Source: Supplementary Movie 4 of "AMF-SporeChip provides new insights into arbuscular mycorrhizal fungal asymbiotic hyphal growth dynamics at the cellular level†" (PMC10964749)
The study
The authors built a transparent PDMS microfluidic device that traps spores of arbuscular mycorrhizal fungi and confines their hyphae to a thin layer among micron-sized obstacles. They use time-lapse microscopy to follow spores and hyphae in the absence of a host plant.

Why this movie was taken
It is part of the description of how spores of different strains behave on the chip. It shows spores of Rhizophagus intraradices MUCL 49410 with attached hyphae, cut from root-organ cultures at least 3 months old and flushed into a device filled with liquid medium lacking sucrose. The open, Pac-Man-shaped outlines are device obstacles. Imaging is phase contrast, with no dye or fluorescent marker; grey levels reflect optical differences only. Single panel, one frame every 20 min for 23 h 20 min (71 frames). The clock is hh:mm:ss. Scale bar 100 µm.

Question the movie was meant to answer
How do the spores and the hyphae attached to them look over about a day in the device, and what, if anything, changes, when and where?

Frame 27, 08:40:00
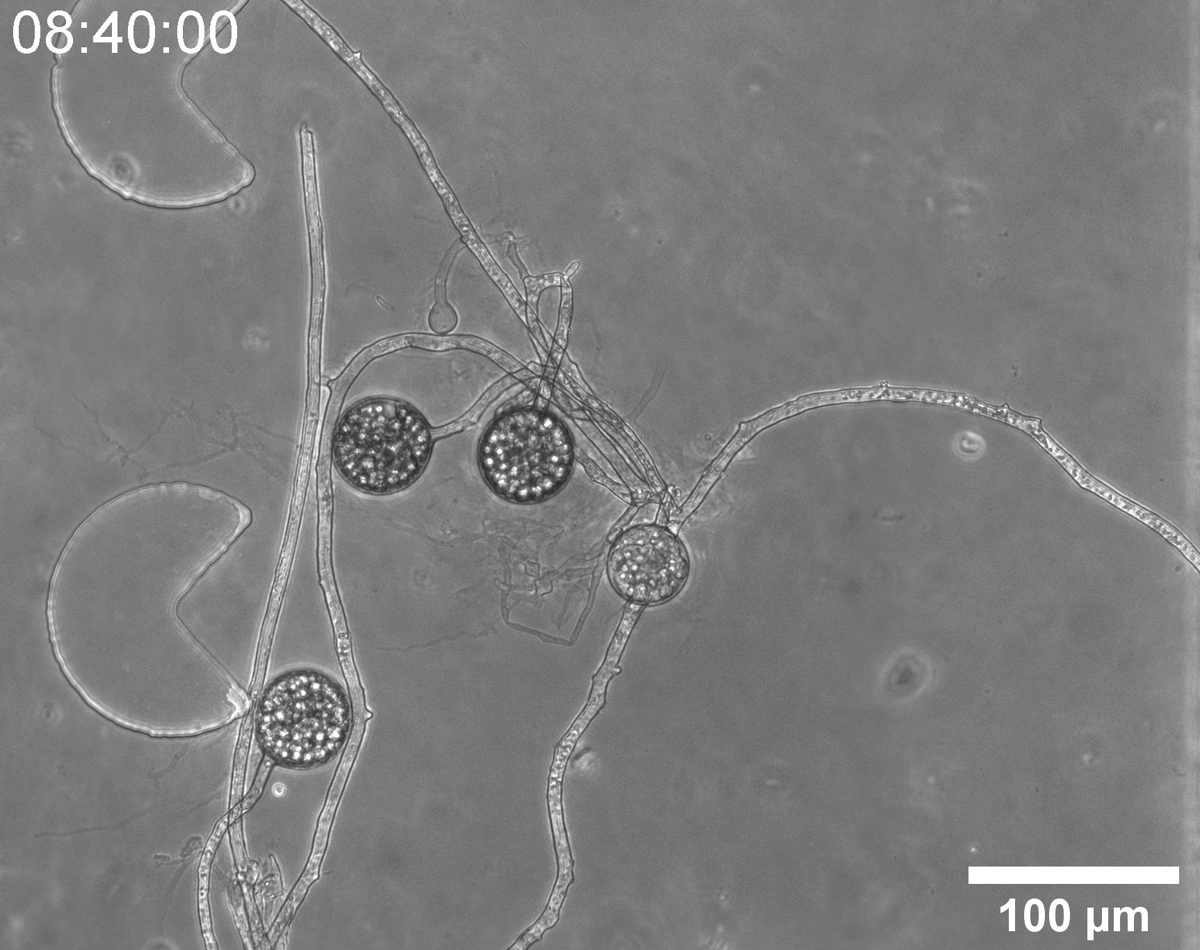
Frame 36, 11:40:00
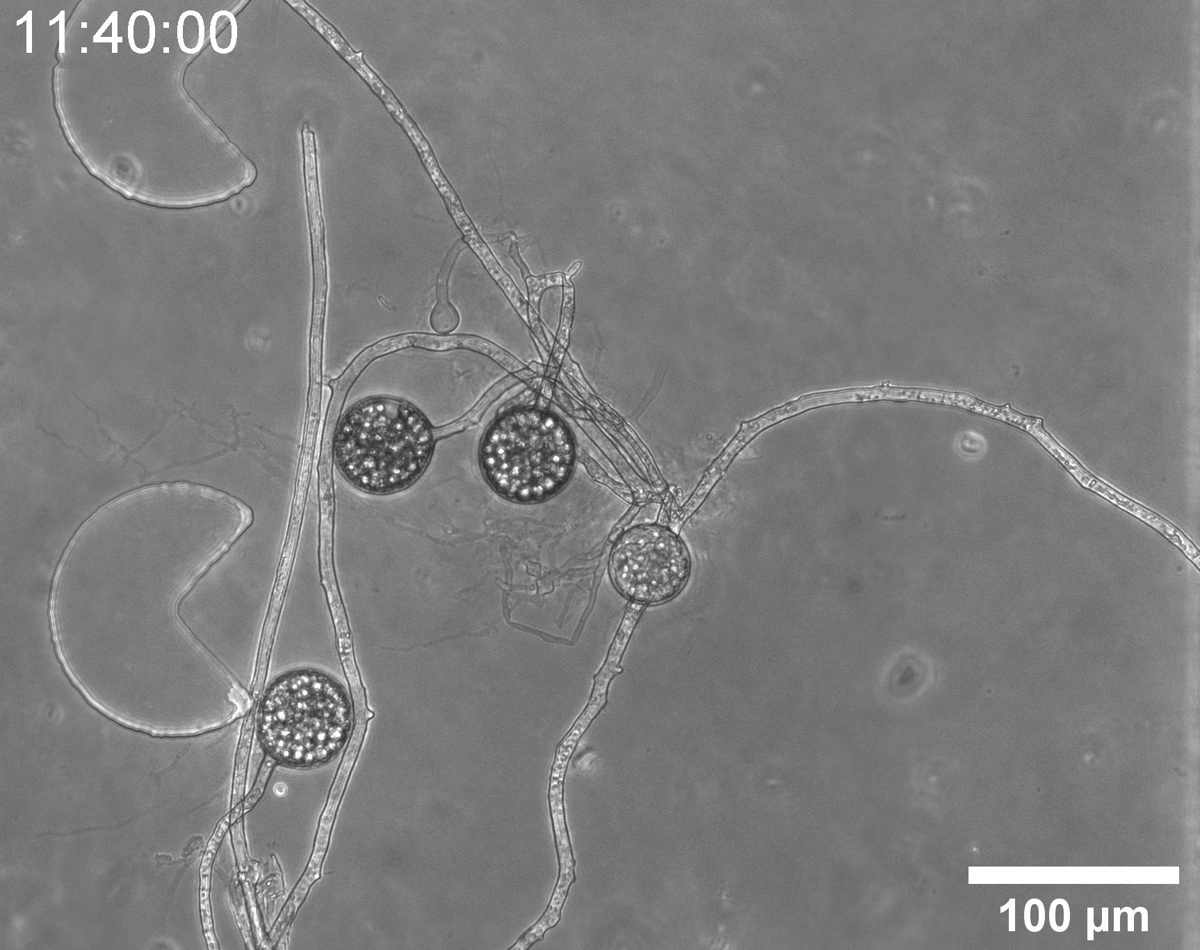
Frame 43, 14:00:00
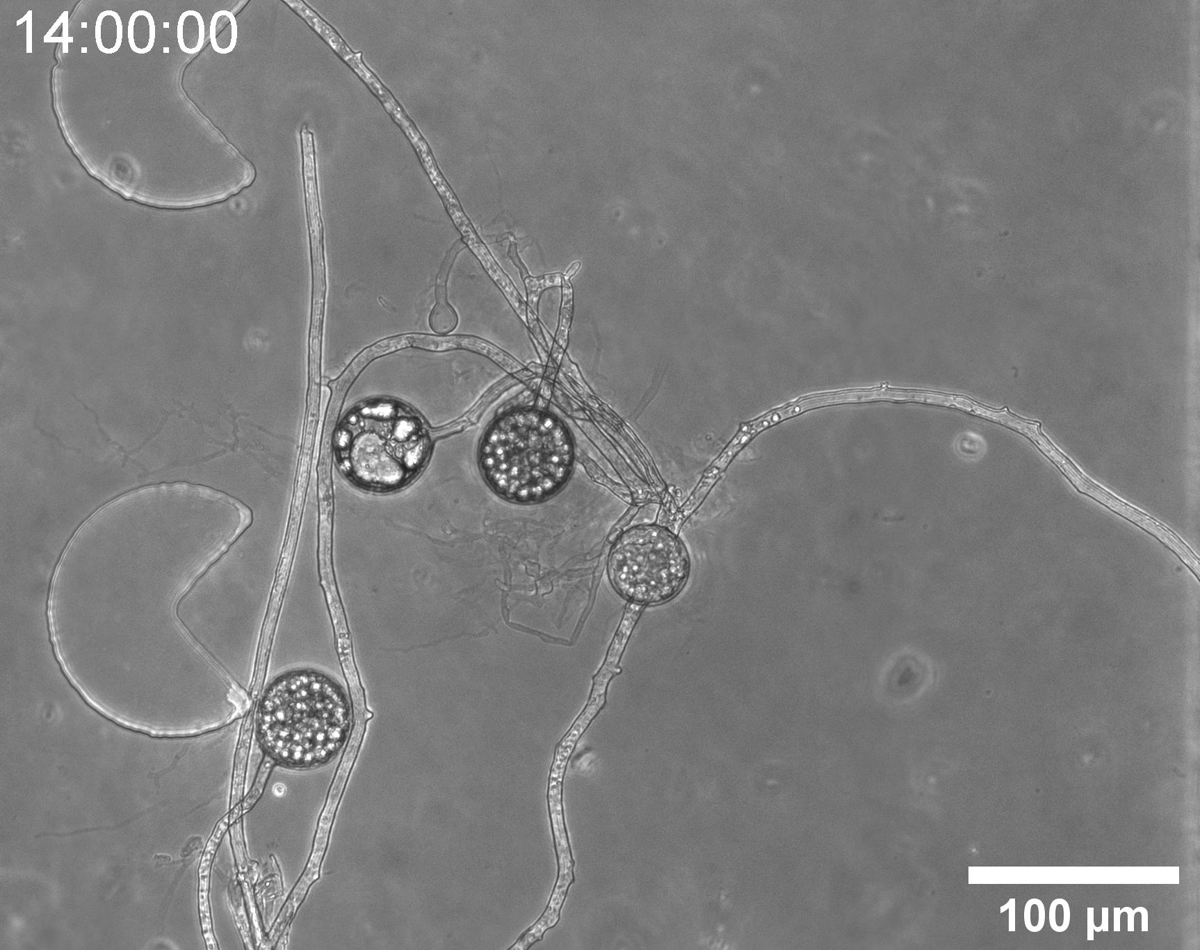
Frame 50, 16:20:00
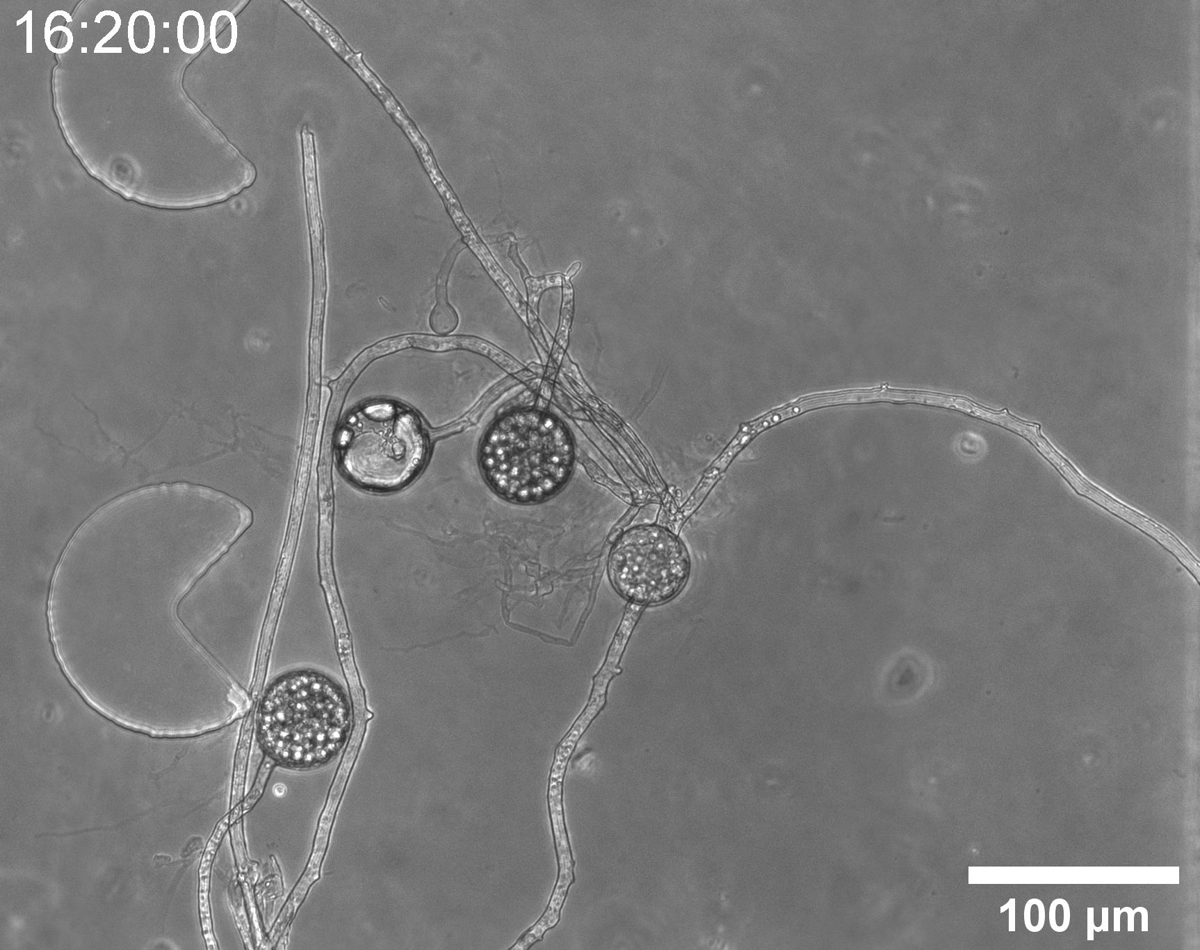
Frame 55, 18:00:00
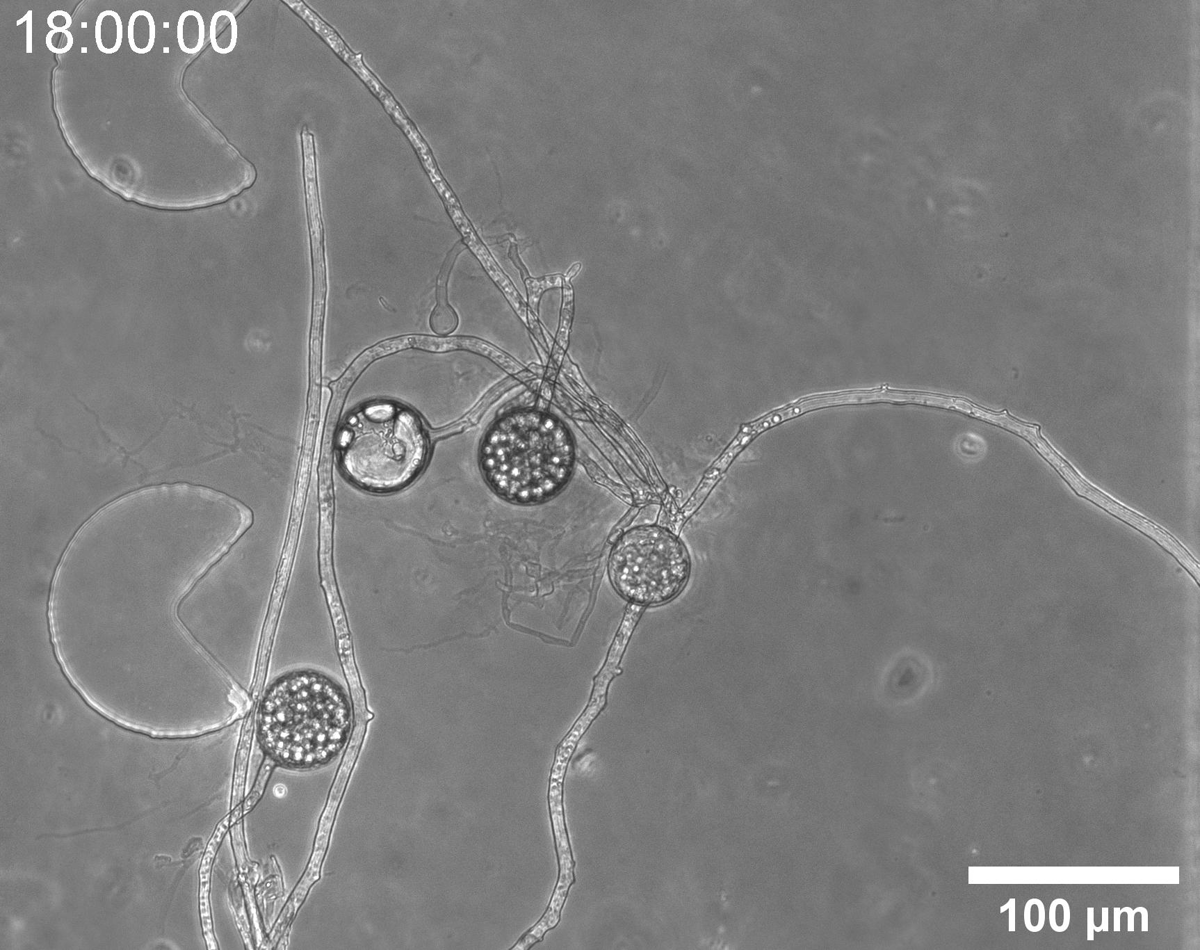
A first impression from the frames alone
A dense spore ejects refractile bodies along a traceable hyphal route, then loses its droplet organisation within about 40 minutes. Seen: the globule pattern lasts for about 12 h. Bright slugs then fill the subtending hypha (12:40), and a droplet train lies along the arching hypha (13:20). By 14:00 the spore holds a few large fused masses inside an intact round wall. Material therefore leaves before the droplets fuse. Established: coated lipid droplets in living cells normally resist coalescence. Inference: pressure-driven expulsion comes first, and failure of droplet coats and membranes follows. Uncontrolled export that ends in death is likelier than mobilisation for growth, since no tip grows in view.

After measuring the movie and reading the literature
Fungal spore leaks globules, then collapses inside
In one fungal spore on a chip, bright globules moved out along the attached hypha for over an hour before the globules left inside merged into a few large masses; a second spore followed the same order less clearly and a third could not be ordered, while the source paper's text puts the collapse first.

The tests that would decide cause were not possible: there is no lipid or membrane dye, no pressure reading and only one frame per 20 minutes. What follows is an order of events, counted in three collapsing spores of one movie that are probably not independent.

In spore 1 the observation is real. The globular interior is stable for 12 hours. Bright slugs enter its neck at 12:20, one frame earlier than first reported, and advance along one traceable route through the subtending hypha and a hyphal bundle, reaching more than 200 µm by 13:20. Until then the globules have not grown. At 13:40 the interior is rearranged and its largest bright blob has tripled; at 14:00 a few large masses remain. Export leads fusion by 80-100 minutes. The arch stops moving between 13:40 and 14:00 and stays frozen, so arrest and fusion coincide within the sampling.

Outflow before gross fusion holds for 2 of 3 spores, with unequal strength. Spore 3's stalk moves from about 19:00 and is filled by 20:20; gross fusion is at 21:00, though slight coarsening comes earlier. Spore 2 shows slugs and partial fusion in the same frame, with hyphae still moving, so it neither supports nor refutes the order.

Several measurements limit the story. The hypha below spore 4 scrambles at about the same time as those around spores 2 and 3, yet spore 4 does not collapse. Hyphal disturbance is therefore not a sign of coming collapse. A slow outward creep of granules, about 60 µm in 11 hours, precedes the event clearly only in the arch joined to spore 1, and its link to collapse is untested. Focus shifts from frame 64 weaken the late readings.

The best reading is terminal leakage followed by loss of internal order. Death, lipid identity, pressure and coat failure are inferences. Expulsion alone does not mean death: in the paper's Movie 2 bright contents leave hyphal stubs before germination, and those spores keep their texture. Chip confinement or cutting may be the trigger, although same-strain spores in another movie last 78 hours. Of four other movies opened none repeats the collapse.

The paper already reports internal collapse with sudden ejection for this movie. Its text places ejection after collapse; spore 1 shows the reverse. Fig. 2, the only figure opened, shows germination. What is left as new is small: a corrected order in one well-measured spore, with partial support from a second.

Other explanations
1. Chip or handling damage as trigger (cutting, pressure loading, 49 µm spores in a chamber of nominal 10 µm height). FOR: geometry; spores 2, 3 and several hyphae fail within about 2 h, as a shared disturbance would give. AGAINST: delay of 12-20 h; spore 4 does not collapse; same-strain spores in s002 last 78 h. About 50% as contributor; compatible with the main explanation; not testable here.
2. Regulated discharge before germination or to an off-screen sink. FOR: Movie 2 shows bright stub contents fading before tips grow, with spores keeping their texture; the early creep is directed. AGAINST: this spore ends fused and its hypha frozen. About 20% for the early phase, under 5% for the whole event.
3. Fusion first, then ejection, as the paper words it. Against it for spore 1 (slugs 4-5 frames earlier); weaker for spore 3; open for spore 2. About 5% for spore 1.
4. Focus, drift or display artefact. Rejected at frames 36-44. Focus shifts from frame 64 and position jumps at 67-70 weaken late readings of spores 2 and 3. Under 2% for spore 1.
5. Slugs from another spore. They first appear at spore 1's neck and move outward. About 3%.

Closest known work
PMC10964749 (opened, source) is the nearest: same event, same movie. What is left as new is the measured order in spore 1 (opposite to the text), the hyphal creep beforehand and the arrest.
PMC11570285 (opened in passages): spore lipids used in germination, storage and germination rate; no ejection or fusion in the passages read.
PMC7688922 (opened in passages): only reference-list matches, pointing to Bago 2002 (PMC148950) on storage lipid translocation, not opened.
PMC5352753 (not opened, abstract opening only): storage organs in dead roots.
Seven searches of titles and abstracts found no other time-resolved account; older literature is poorly covered, so absence is weak evidence.

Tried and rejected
Clear vacuole in spore 1 as a pump: seems to widen by eye at 38-41, but measured area stays 46-66 px without trend; the measure had no positive control.
Spore shrinkage as lost volume: confounded by contrast and partly reversed.
Arrest before fusion as a rule: fails in spore 2, unresolved in spore 1.
Hyphal scrambling as an early sign of collapse: the hypha below spore 4 scrambles and that spore does not collapse.
A texture jump as sign of collapse: it also rises at frames 64-66 of s002 in two spores and falls back; frame 64 is visibly defocused. Spore 1's fused masses persist to the end.

